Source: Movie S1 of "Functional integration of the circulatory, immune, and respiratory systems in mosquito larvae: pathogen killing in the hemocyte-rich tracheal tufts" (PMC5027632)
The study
The authors compare larvae and adults of the malaria mosquito Anopheles gambiae, using labelled immune cells, heart muscle and injected particles or bacteria to ask whether the circulatory and immune systems interact in larvae. Experiments use fourth instar larvae.

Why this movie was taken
It is part of the basic anatomical description of the eighth abdominal segment. There, thin tracheoles forming the tracheal tufts arise from the ventral base of the two dorsal longitudinal tracheal trunks; the narrow tubular heart ends just behind the border between segments seven and eight. A living larva is filmed through its dorsal cuticle. The single-panel image is greyscale and looks like transmitted light; no fluorescent marker, treatment or genotype is stated for this movie. Dorsal view, anterior on the left, played in real time. The file opens with a title card. No scale bar or clock is visible in the frames seen, and frame interval and magnification are not given.

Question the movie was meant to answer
What do the tracheal tufts and the heart do in the living larva, and is there any relation between them?

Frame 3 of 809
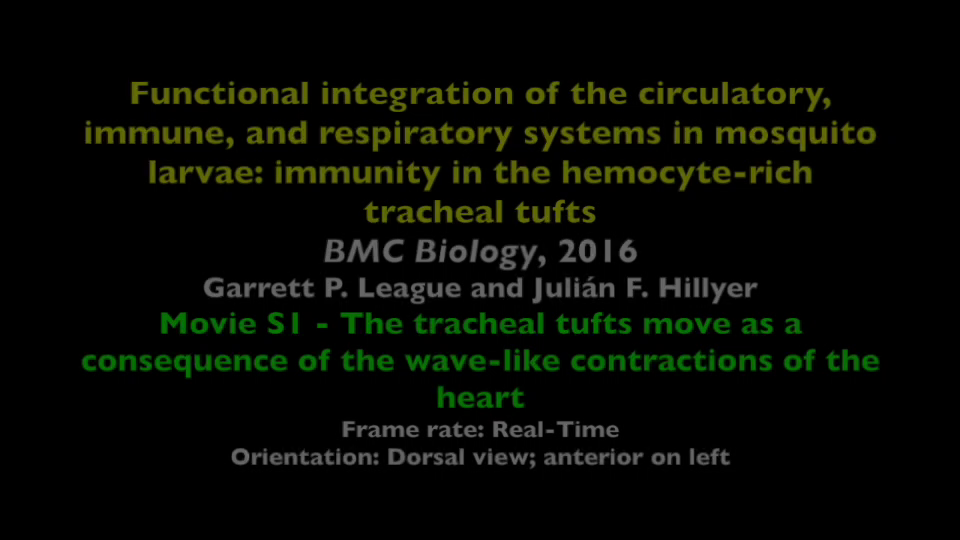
The system is the rear of the open circulation in a mosquito larva, where the heart meets the respiratory tree. The heart is a thin muscular tube along the dorsal midline, ending just behind the border between segments seven and eight. Earlier work on *Anopheles gambiae* larvae found that it beats only toward the head, drawing hemolymph in through its posterior opening and releasing it anteriorly. On either side run the two gas-filled longitudinal tracheal trunks, which connect to the spiracles on the eighth segment. Tracheoles branch from their ventral base as tufts bathed in hemolymph, probably well placed to exchange gas with fluid heading into the heart.

The movie asks whether the tufts move, and whether that motion follows the heartbeat. The heart could tug them through physical attachments or the hemolymph it draws in could sway them; gut or body-wall movements would be rival causes. Tuft motion locked to each contraction would favour the heart, though timing alone would not separate tugging from flow.

No larva is visible yet, so the state of heart and tufts is unknown. The title card says that heart contractions move the tufts, which is the authors' conclusion and still has to be checked against the footage.

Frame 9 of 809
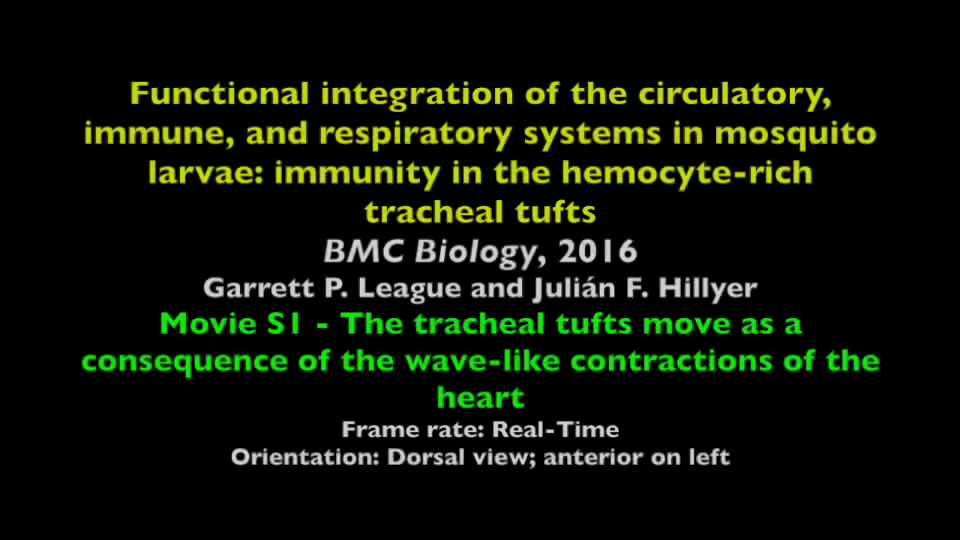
The heart and tracheal tufts have still shown nothing, because the larva is not yet on view and only the title card is present. This interval therefore gives no evidence for or against a link between them.

The card's wording does sharpen what to look for. It calls the contractions wave-like, meaning that the heart muscle would shorten in sequence along the tube rather than all at once. If each wave starts at the posterior end, as the headward beating known from other work implies, the tufts should shift as the wave sets off beside them, before the heart narrows farther forward. Motion unrelated to that sequence would point instead to the gut or body wall.

The title also calls the tufts hemocyte-rich, but no label for these immune cells is stated for this movie, so it will probably speak only to mechanics.

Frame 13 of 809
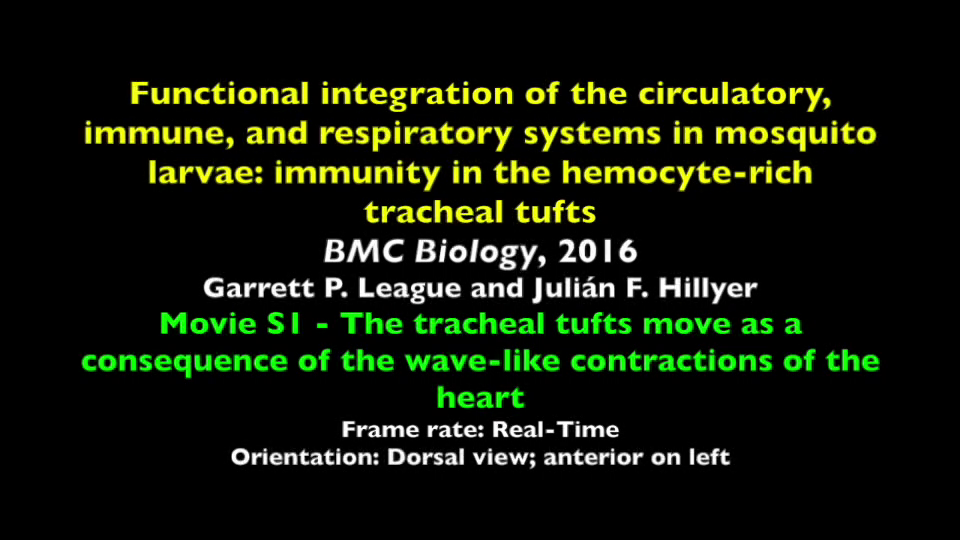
The larva's heart and tracheal tufts are still not on view; only the title card is present, so the interval says nothing about whether they move together.

The card states that playback is real-time, which matters for the physiology: once the larva appears, the pace of the tuft movement should be its true pace and can be compared directly with the heart's contractions. If the tufts shift once per contraction and rest whenever the heart pauses, heart-driven motion would be favoured. Slower or irregular shifts would more probably come from gut peristalsis or body-wall muscle.

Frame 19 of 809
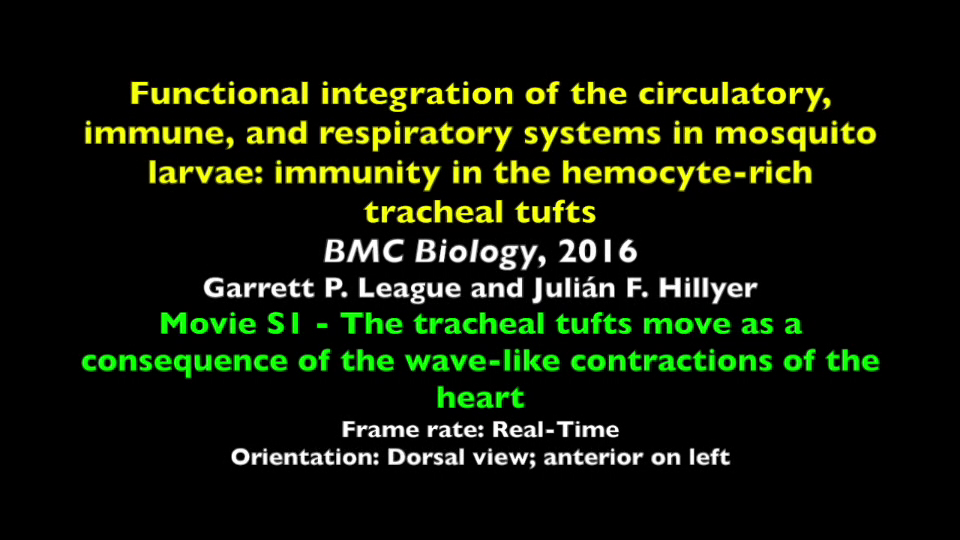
The heart and tracheal tufts remain unseen, since only the title card is present, so neither the beat nor any tuft movement can be judged yet.

The stated dorsal view does affect what the larva can reveal. The tufts arise from the ventral base of the tracheal trunks, so the gas-filled trunks will probably hide part of them, and the most visible tracheoles should be those spreading out beyond the trunk edges. Pulls toward the midline or toward the head would show as sideways or lengthwise shifts, whereas movement deeper into the body would mostly appear as loss of focus. Tufts that seem still in this view could therefore still be moving up and down in the hemolymph.

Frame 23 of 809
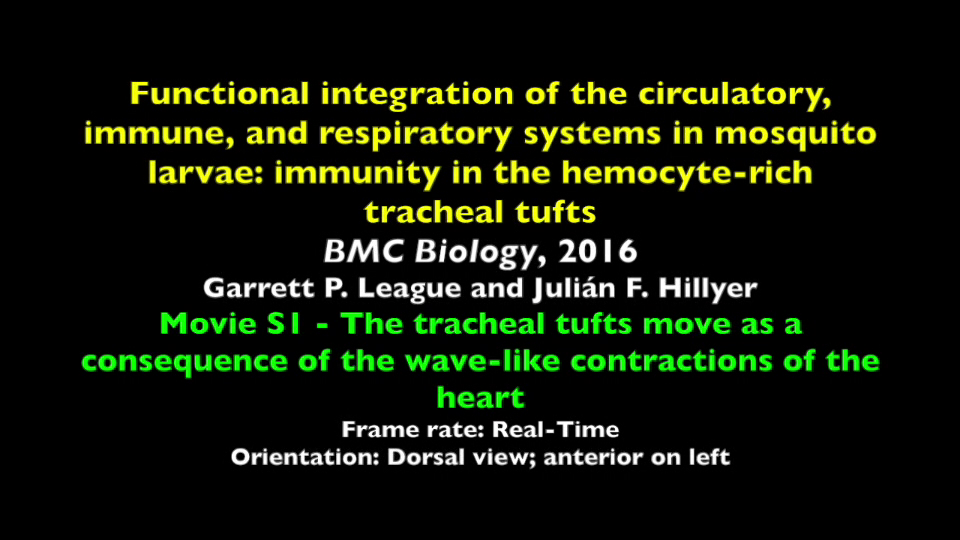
The larva's heart and tracheal tufts are still out of view behind the unchanged title card, so this interval adds no evidence about whether they move together.

My earlier expectation that the tufts should shift as each wave sets off was too narrow, because it fits a direct pull by the contracting heart better than movement by inflowing hemolymph. An insect heart generally fills as its wall relaxes and widens, so tufts swayed by inflow could move after the contraction has passed their end of the tube. Tufts attached to the heart could also recoil in that phase, so the timing would remain only suggestive.

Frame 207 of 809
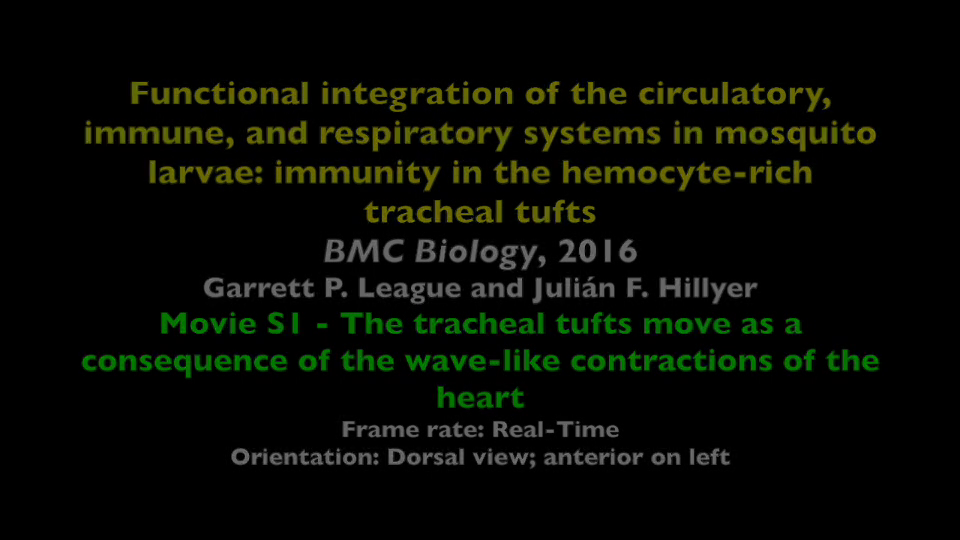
The heart and tracheal tufts have still not been seen: the title card is fading out with no larva behind it, so the dimming is an editing transition and says nothing about the animal. Whether the tufts move with the heartbeat remains untested.

When the larva appears, the two organs will probably not be equally easy to follow. Gas-filled tracheae bend light strongly against the surrounding hemolymph and should stand out without a label, whereas the heart is a thin, nearly transparent muscular tube filled with that same fluid. The tufts may therefore show a rhythm more clearly than the heart wall does. Rhythmic tuft movement alone should not be taken as proof of a heartbeat; the heart wall itself needs to be seen narrowing and widening at matching times.

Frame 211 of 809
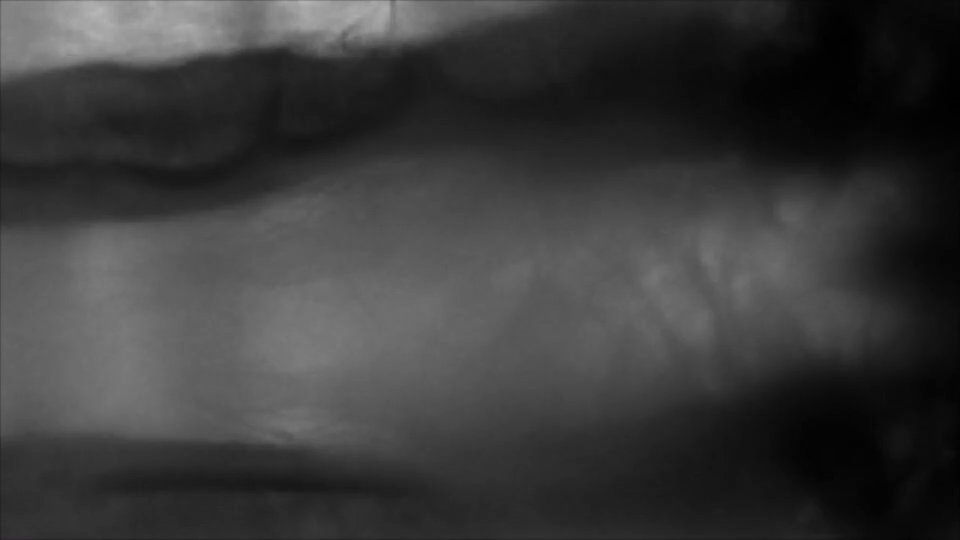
The larva's respiratory tree is now in view, and its layout would let tufts and heart interact. Two dark bands flank a paler midline and merge into deep shadow toward the tail. They are probably the dorsal tracheal trunks nearing the spiracles, since gas in a tube bends transmitted light away, though overlying fat body or pigment could add to the darkness. Beside the inner edge of each trunk, fine wavy filaments lie bunched together, most likely tracheoles of the tufts. Coarser branching streaks nearer the tail could be tracheoles too, but their identity is uncertain.

If the bunched filaments are the tufts, they lie in the hemolymph close to where the heart should open. The heart wall cannot be traced with confidence along the midline, which fits my expectation that the tracheae would be easier to see than this transparent muscle. With only one view of the animal so far, neither beating nor tuft movement can be judged.

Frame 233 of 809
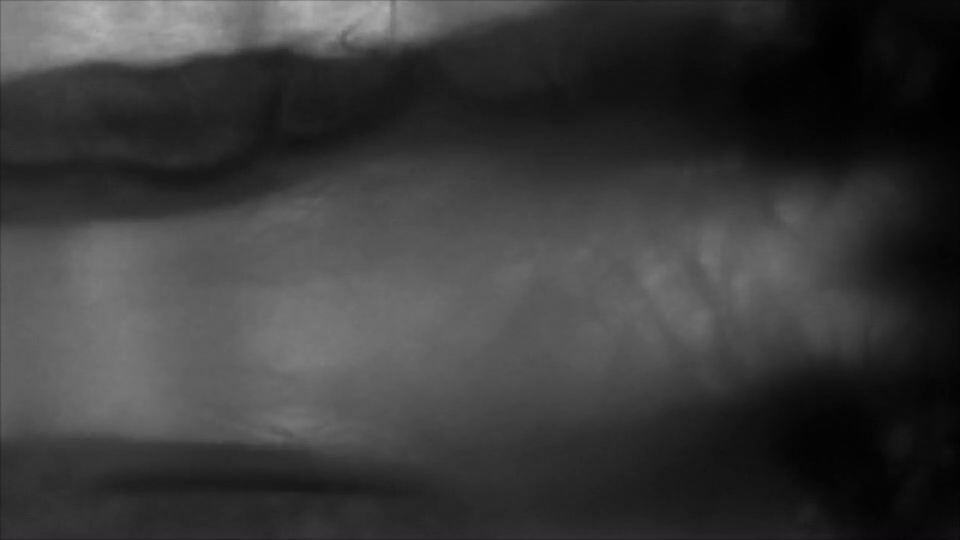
The tufts have made one excursion toward the midline and back, the first movement seen in this larva. The filaments, probably tracheoles, are bunched beside both trunks at first. They quickly spread inward, stay extended for nearly two-thirds of the interval, then blur and return to nearly the same place. The pale midline area beside the tufts is narrower whenever they are bunched. The two trunks move apart by only about 2% of their spacing while the tufts are spread, so whole-body movement is an unlikely cause.

Opposite sides moving together suggests a shared midline driver. A contracting heart linked to the tufts by fine attachments could move them and let them recoil as it relaxes; hemolymph flow or gut movement could also do this. The heart wall cannot be traced clearly, so the phase of the beat is inferred. Some sharpening may come from tracheoles shifting in depth.

The coarser streaks nearer the tail hardly move, so these mobile filaments farther forward are the better candidates for tufts. One cycle cannot establish a rhythm.

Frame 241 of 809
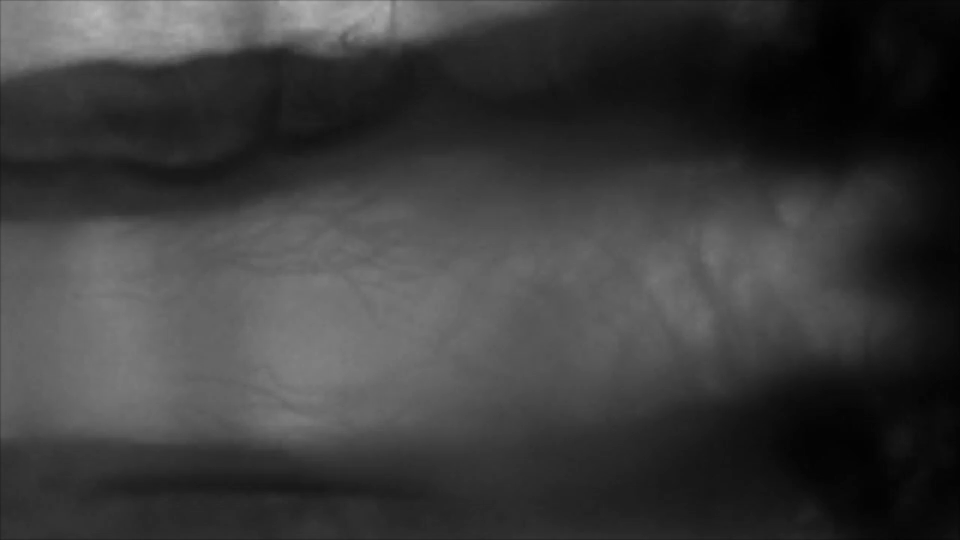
The tufts are being drawn toward the midline a second time, so the first excursion was not a one-off. The tracheoles start bunched beside both trunks, spread inward early in the interval and then stay extended with only small further shifts. Fine filaments also appear farther forward, so the displacement extends along the segment. The trunks and the streaks nearer the tail barely move, which again argues against the whole body shifting.

A quick inward stroke followed by a hold would fit heart muscle shortening and briefly staying contracted while it pulls on attached tracheoles. Some filaments look longer and smoother by the end, perhaps because they are under tension, although a change in depth could produce the same look. Return has not begun here. The heart wall still cannot be followed, so its contraction remains inferred; two similar strokes suggest a rhythm but cannot exclude flow or gut movement.

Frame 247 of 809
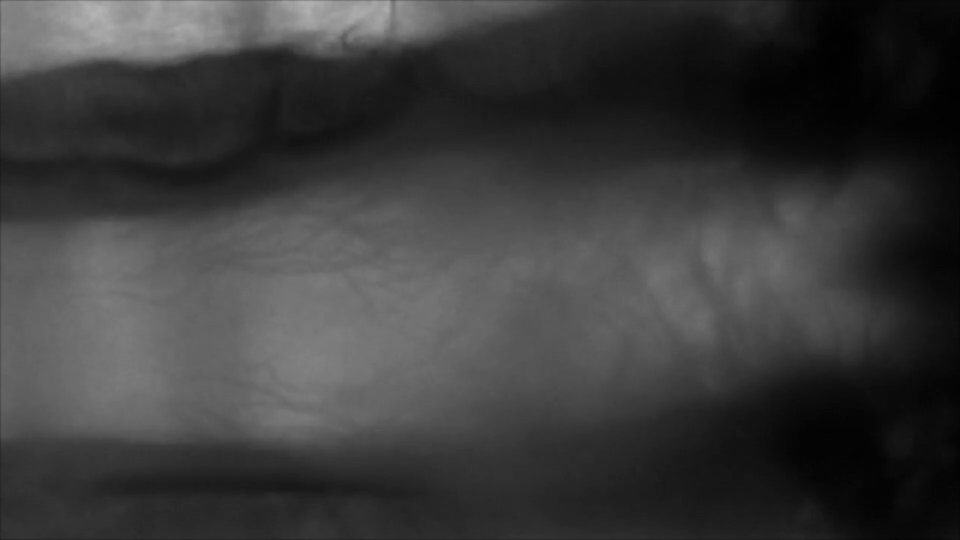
The tufts stay extended toward the midline through this interval, so the second excursion has settled into a hold. Tracheoles beside both trunks keep nearly the same reach and branching pattern, and the small shifts along individual filaments are too slight to count as a new stroke or the start of recoil. The trunks and the streaks nearer the tail also stay in place.

A steady hold suggests that the force moving the tufts is either maintained or balanced by their own elasticity. Heart muscle that stays shortened while the wave travels headward could do this through attachments. A brief pulse of hemolymph explains it less easily, though sustained inflow could still hold the tracheoles out. I earlier read the hold as contraction, but without a visible heart wall the extended position could instead be the quiet phase between beats. The speed and timing of the return may help, but only the heart wall itself can settle the phase.

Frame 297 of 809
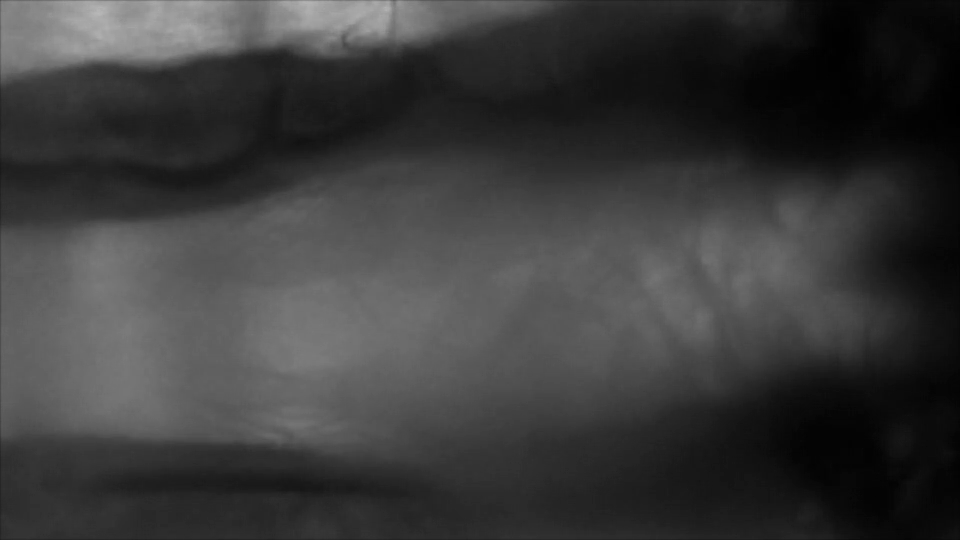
The tufts are cycling in a reproducible rhythm, which favours a pacemaker-like driver such as the heart over irregular gut movement. By this frame the tracheoles are folded close beside both trunks. One cycle earlier, about 22 frames back, they were in nearly the same folded state, and in between they reached the same extended branching pattern held before.

Each cycle combines quick shifts with a hold. The tracheoles blur and spread inward within a few frames, stay extended for nearly two-thirds of the cycle, then blur and retract at least as fast. Fading from focus suggests that some travel is in depth.

The folded state is brief, so my first reading of the hold as contraction may be backwards: the extended position could be rest between beats, and the folding the active stroke. The trunks also draw about 2% closer together as the tufts fold, as if something at the midline were tightening. Attachments under tension during the hold would still fit the original reading. The heart wall remains untraceable, so the driver is inferred.

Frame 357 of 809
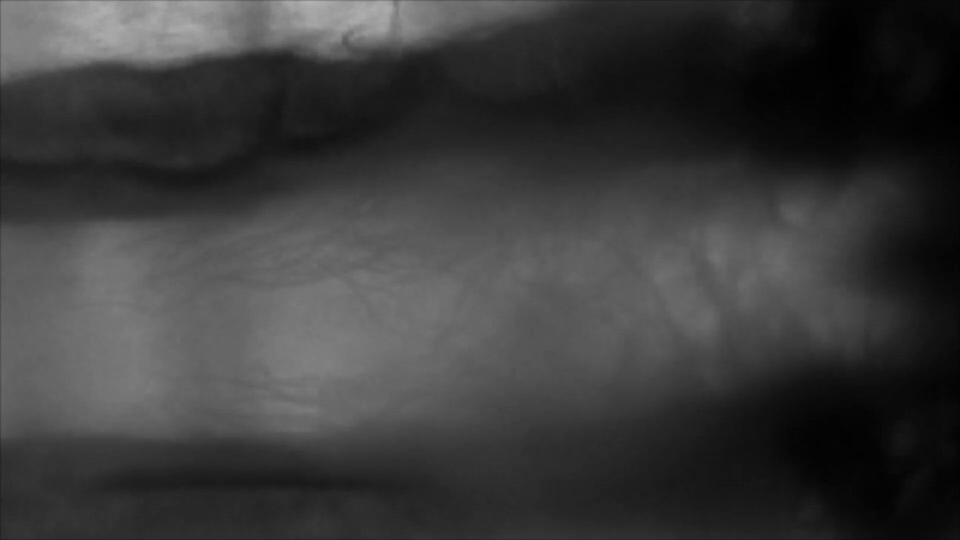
The tufts complete nearly three more cycles at the same pace, about 22 frames, so their driver stays regular. In the latest one the tracheoles begin extended, fold close against both trunks within about three frames, pass through a blur and regain nearly their full reach over the next five or so. They then hold their branching pattern to the end of the interval, again about two-thirds of the cycle.

The resting position itself changes. After the fold near 317 the extended filaments come back in a different arrangement from the earlier holds, and the trunks rest about 1% closer together. The beat does not change, so this is probably a slow body-wall or gut movement, or a shift in depth, laid over the tufts' rhythm.

The long hold strengthens the view that extension is the resting position and folding the active stroke, probably followed by elastic recoil. However, the visible fold is outward, so a simple inward tug by a narrowing heart fits poorly. Attachments pulling partly in depth, or hemolymph displaced as the heart empties or fills, remain possible. No heart wall can be traced, so contraction is still inferred.

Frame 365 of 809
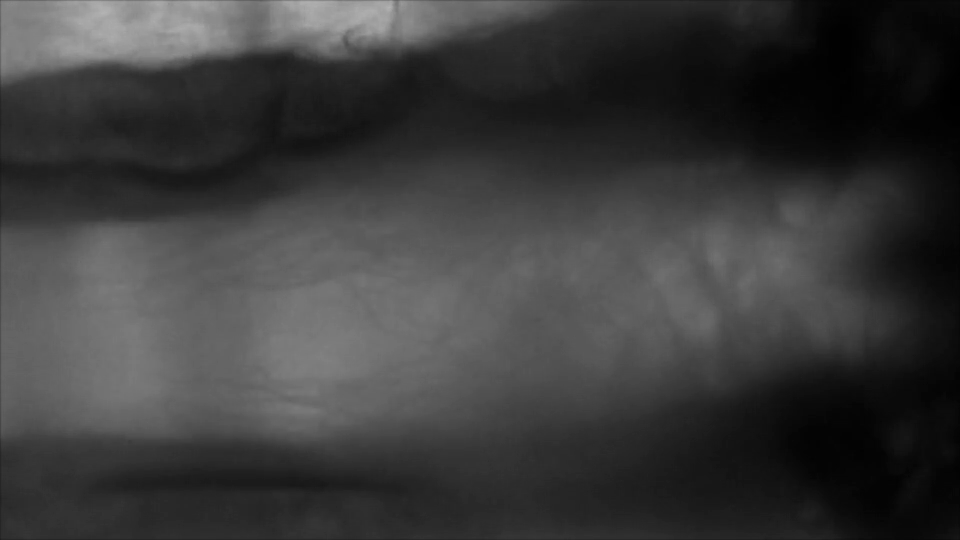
The driver of the tufts fires again, producing one brief active stroke with almost the whole return. The extended tracheoles leave the midline space within about three frames, pressing against both trunks or dropping out of focus. About four frames later they regain nearly their full reach and the same branching pattern, though still slightly soft. Such faithful recovery suggests that elastic tracheoles or their attachments reset them, rather than a random flow carrying them back.

This fold falls 63 to 64 frames after the folded state at frame 297, close to three cycles of about 21 frames, so the rhythm has held. If the file plays at roughly 30 frames per second, which is an assumption, that is near 1.4 strokes per second, plausible for a mosquito heart and fast for gut peristalsis. Both sides fold together while the trunks draw about 2% closer and then part again, as if something between them tightened, which again favours a local midline driver. The heart wall is still not traceable, so pull and displaced hemolymph remain unresolved.

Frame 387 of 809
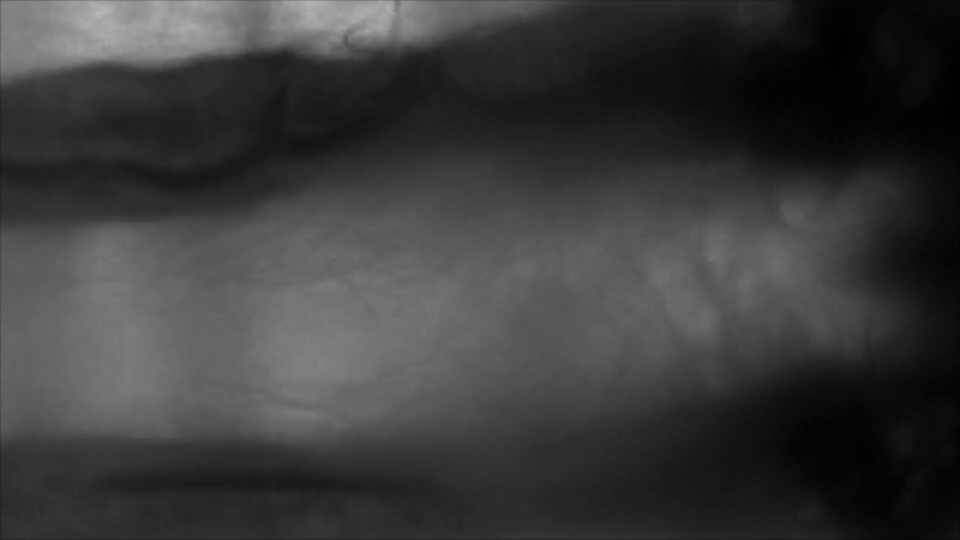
The tufts complete one more stroke on schedule, about 22 frames after the last, so their driver is behaving like a steady pacemaker. The tracheoles settle fully into the extended pattern and hold it for at least 11 frames. They then fold against both trunks within about two frames, and are extended again four or so frames after the fold was last seen.

The folded state is not just a turning point: the filaments stay bunched beside both trunks for at least three frames, with only slight shifts. My earlier picture of a brief impulse followed by immediate recoil was therefore too simple. Something probably holds the tufts aside briefly, perhaps heart muscle staying shortened through attachments, or continuing hemolymph displacement.

The trunks draw about 2% closer together during the fold, opposite to the outward sweep of the tufts, so the tufts are not merely carried by them. In fly larvae, alary muscles linking heart and body wall loop around tracheal branches (PMC10822924), so a contracting heart could plausibly tug both trunks. The heart wall remains untraceable, so which phase of the beat folds the tufts is still unproven.

